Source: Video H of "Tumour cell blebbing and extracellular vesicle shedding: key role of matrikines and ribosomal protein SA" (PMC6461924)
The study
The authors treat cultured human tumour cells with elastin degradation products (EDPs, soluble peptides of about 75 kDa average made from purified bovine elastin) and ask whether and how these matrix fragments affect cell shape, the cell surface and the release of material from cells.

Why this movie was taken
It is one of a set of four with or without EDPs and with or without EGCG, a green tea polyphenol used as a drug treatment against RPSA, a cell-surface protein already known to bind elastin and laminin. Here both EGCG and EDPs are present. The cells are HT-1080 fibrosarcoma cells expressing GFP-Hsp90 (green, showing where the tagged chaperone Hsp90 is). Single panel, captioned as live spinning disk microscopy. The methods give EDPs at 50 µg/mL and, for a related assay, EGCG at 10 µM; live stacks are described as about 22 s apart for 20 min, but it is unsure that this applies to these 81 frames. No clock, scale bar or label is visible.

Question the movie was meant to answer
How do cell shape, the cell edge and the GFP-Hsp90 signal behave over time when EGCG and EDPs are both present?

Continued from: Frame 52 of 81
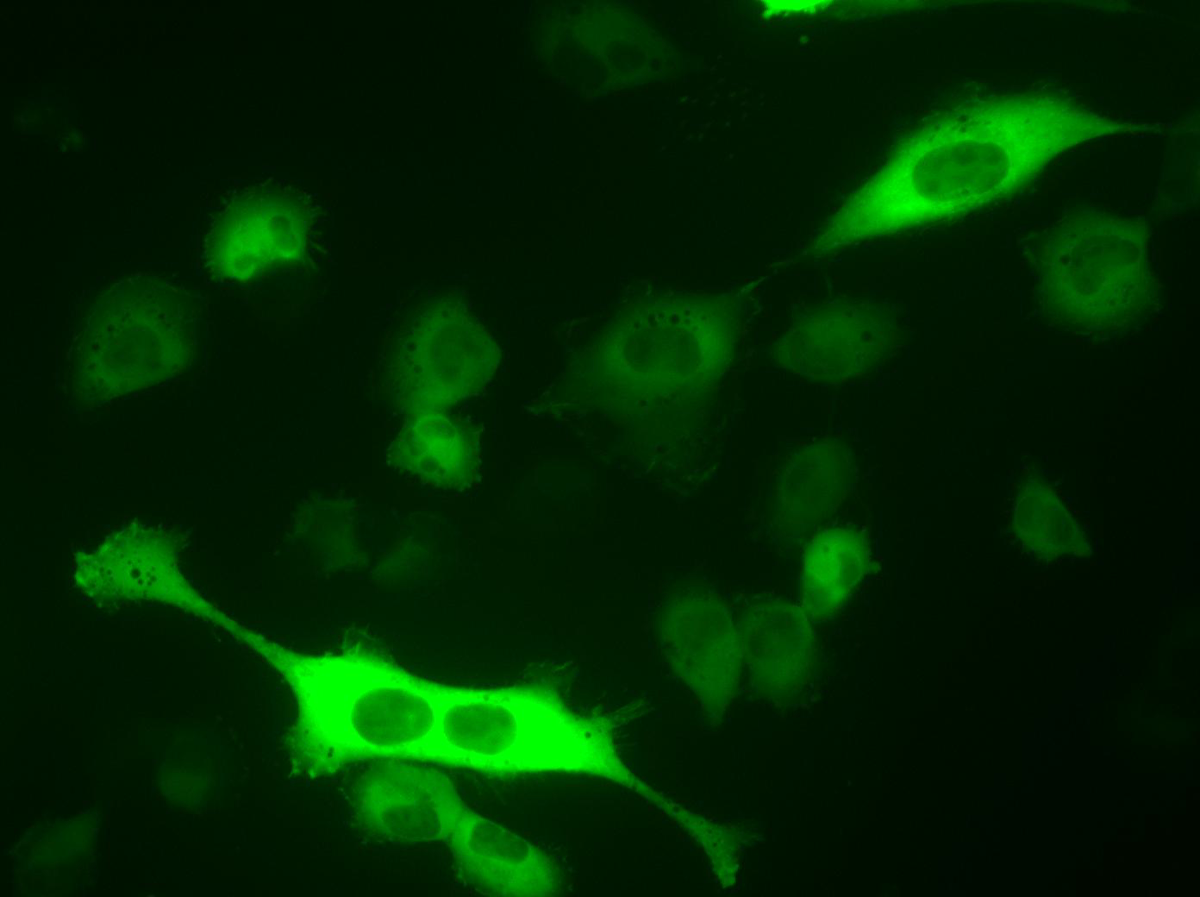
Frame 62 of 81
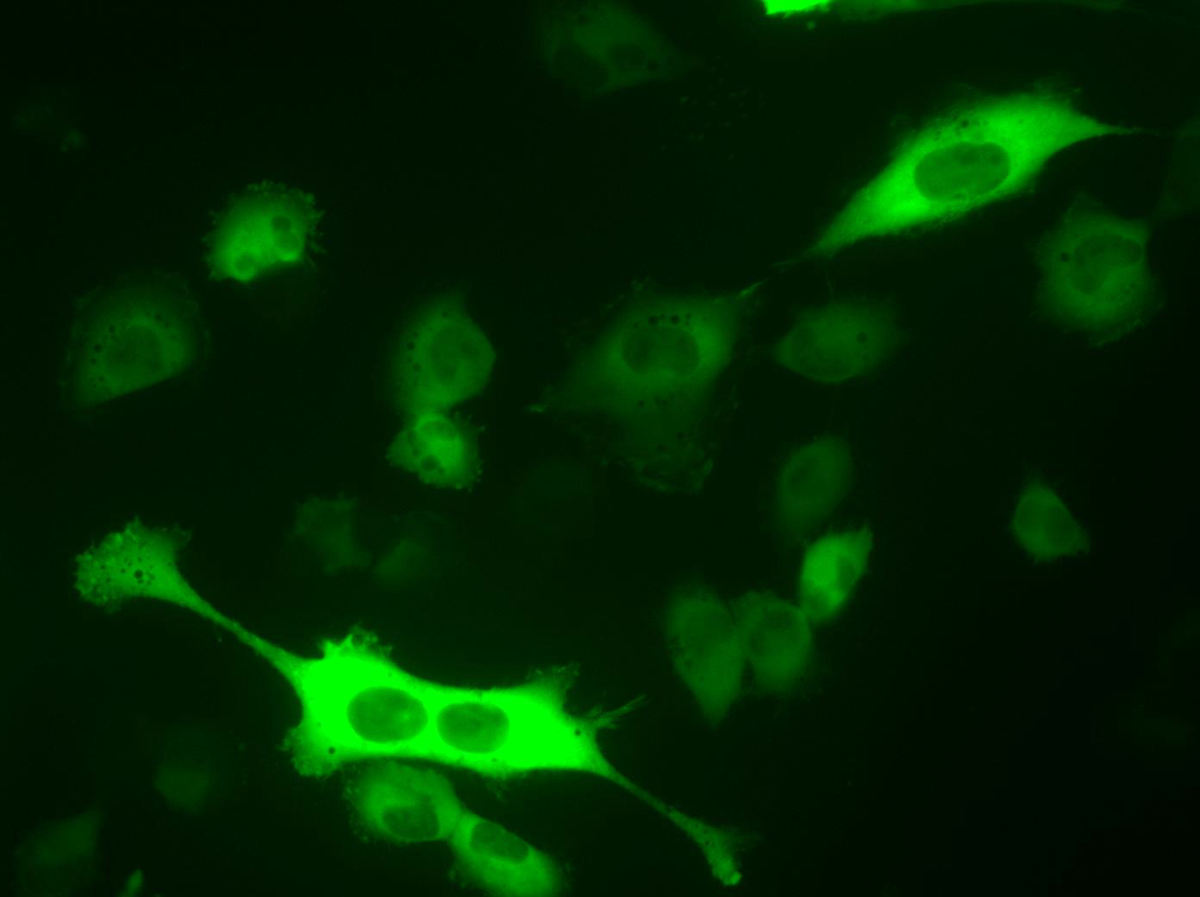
The cells keep their protrusions local and reversible, taking cytoplasm back into the body rather than losing it. In the curved cell, the small round knob is drawn back within about two frames, and the top then extends into a point. As with the earlier knobs on this flank, rapid retraction fits a bleb regaining its actin cortex, though a short protrusion could do the same. These are isolated events, not continuous blebbing.

In the binucleate cell, the ruffle at the shoulder nearest the far fan opens into loops, then thickens with Hsp90-filled cytoplasm, probably as folded membrane collapses back onto the body. The opposite shoulder's sheet narrows, and the spikes toward the dim neighbour draw together again. Both nuclei drift farther toward the fan while the ends hold, and the opposite neck thins further, supporting continuing tension. The terminal tip rounds into a small knob but stays attached.

The spread cell farthest to the left gains a faint, thin fringe, probably new lamella, although its outline remains smaller than at the start. EGCG plus EDPs therefore still permits local spreading.

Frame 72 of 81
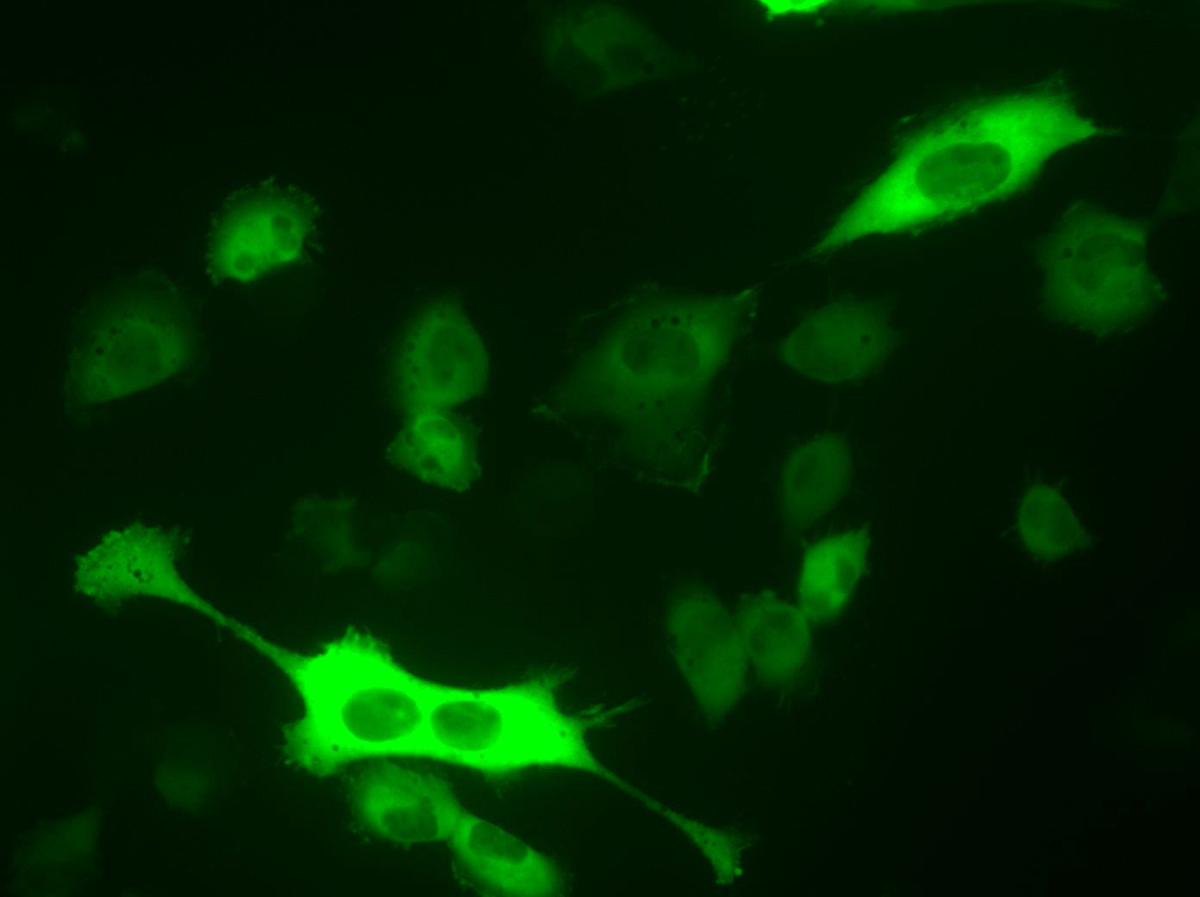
The cells keep withdrawing sheet-like edges and replacing them with spikes, so membrane pushed out in ruffles is taken back. In the binucleate cell, the looped ruffle at the shoulder nearest the far fan collapses within the first half of the interval, leaving a fringe of short spikes. This supports the earlier reading of folded membrane falling back onto the body. Its nuclei creep farther toward the fan, and the opposite side of the body continues to follow while the terminal end holds, drawing the neck behind it thinner. Actomyosin tension is probably pulling the body along between two anchored ends. The terminal knob spreads into a small fan, so it was a reversible protrusion.

The spread cell farthest to the left loses most of its thin fringe late, so that lamella did not become lasting spread area. The elongated bright cell draws in the tapered end of the thread that joins it to a neighbour; the remaining strand becomes very faint, as if the link is thinning toward failure. The faint spread cell's lower margin sharpens into ridges, probably new ruffles. Hsp90 stays cytosolic, with no visible shedding.

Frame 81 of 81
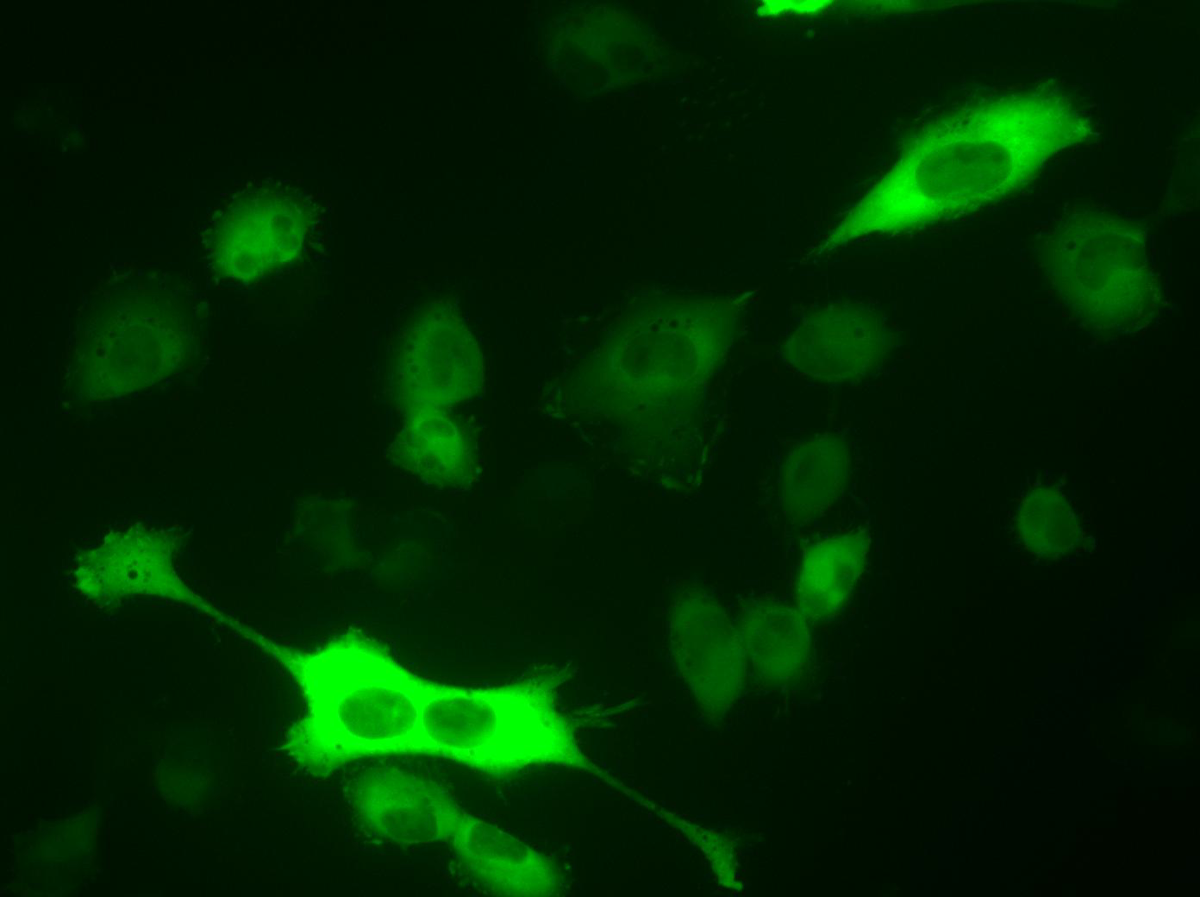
The cells end the movie still exchanging protrusions for contraction, so EGCG plus EDPs has not frozen their edges. In the binucleate cell, the shoulder spikes dwindle to one or two by mid-interval, then a low, rounded fringe replaces them. The nuclei and the opposite side of the body creep farther toward the far fan, stretching the neck behind them, while the terminal fan narrows to a tapered tip. This supports tension across an anchored cell. Inside the far fan, the largest Hsp90-excluding compartment stands out as smaller ones fade, through fusion, loss or a change of focus.

The elongated bright cell loses its faint thread to a neighbour between about frames 74 and 78 and withdraws that tip into a blunt end, probably because the link parted under tension. The faint spread cell's lower ridges break late into separate short streaks, probably as ruffles collapse and leave spikes or retraction fibres.

Tiny Hsp90-containing knobs along the margin of the compact cell farthest to the upper left appear and vanish from frame to frame. They stay at the edge, so small blebs or spike tips are likelier than fragments, though shedding cannot be excluded. Attributing the lack of large blebs to EGCG requires the companion movies.

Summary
HT-1080 cells balance actin-driven protrusion, adhesion and actomyosin contraction. Cytosolic GFP-Hsp90 outlines these changes and brightens where cytoplasm thickens. Times are frame numbers because the interval is uncertain.

Edges remodelled throughout, exchanging spikes, probable ruffles and short fringes. Mostly between frames 5 and 8, the small curved cell moved its nucleus and cytoplasm toward one end, leaving a tail that narrowed by frame 22. The binucleate cell shifted protrusion among its corners: lower ruffles returned by frame 32, and a shoulder ruffle rose by 52, thickened by 62 and collapsed by 72. Its body began to draw in between frames 32 and 42, its nuclei crept toward the far fan from about 42, and by 81 its body was shorter by roughly a sixth and both necks thinner, probably from contraction between anchored ends.

Other cells contracted too. The dim cell above the compact cell lost about 40% of its outlined area by frame 81, including an abrupt snap at 48-49 when it parted from the faint spread cell. The dim cell above the curved cell became a compact oval by about 42-52, and the elongated bright cell lost a thread to a neighbour at about 74-78. Hsp90 stayed mainly cytosolic, and most nuclei stayed dimmer.

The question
This movie answers the descriptive question partly. With EGCG and EDPs present, cells remained attached and edges stayed active, but many cells became more compact. Spikes and probable ruffles dominated. Small bleb-like knobs also appeared: the curved cell raised one at about frames 11-14, 20-21 and 51-53 and took each back, and the upper-left compact cell's marginal knobs came and went. No large, sustained blebbing appeared. GFP-Hsp90 redistributed with cytoplasm, without clear lasting recruitment to the edge. A round spot beside the upper-left compact cell (frames 11-14) faded in place, so shedding is not shown, and small vesicles could escape detection.

In the EDP-only companion, at least one cell contracted and then kept larger clusters of lobed knobs from about frame 54 to the end. That agrees with weaker blebbing here, but knobs also occur with EGCG alone and there is one field per condition. Whether EGCG blocks an EDP effect, or acts through RPSA, cannot be judged from these movies.

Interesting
The binucleate cell's nuclei look smaller in outline at 81 than at 1, as its body shortens and brightens. The cell may be thickening and relieving nuclear flattening. I am moderately confident in the change but less sure of the cause, since focus and light spreading from brighter cytoplasm could contribute. Volume stacks with a DNA label, with and without myosin inhibition, would test this.

Most neighbours become more compact, in some cells already by frame 22. The faint spread cell is a partial exception: its lower lamella fills out, but its whole outline does not grow. Compaction also occurs in all three companions, including the one without EDPs or EGCG, so it is not specific to this treatment; light, temperature or medium stress are possible. I am fairly sure of the compaction, unsure of cause. Area tracking with a paxillin marker, across all four conditions and lower light doses, would separate these.

Small Hsp90-excluding compartments in the far fan become fewer in view, and the largest, distinct since about frame 42, stands out at 81. Fusion or growth of macropinosomes or vacuoles is possible; my confidence is low because single planes may miss some. Fluorescent dextran, a lipid-droplet dye and faster stacks would identify them and show any fusion.

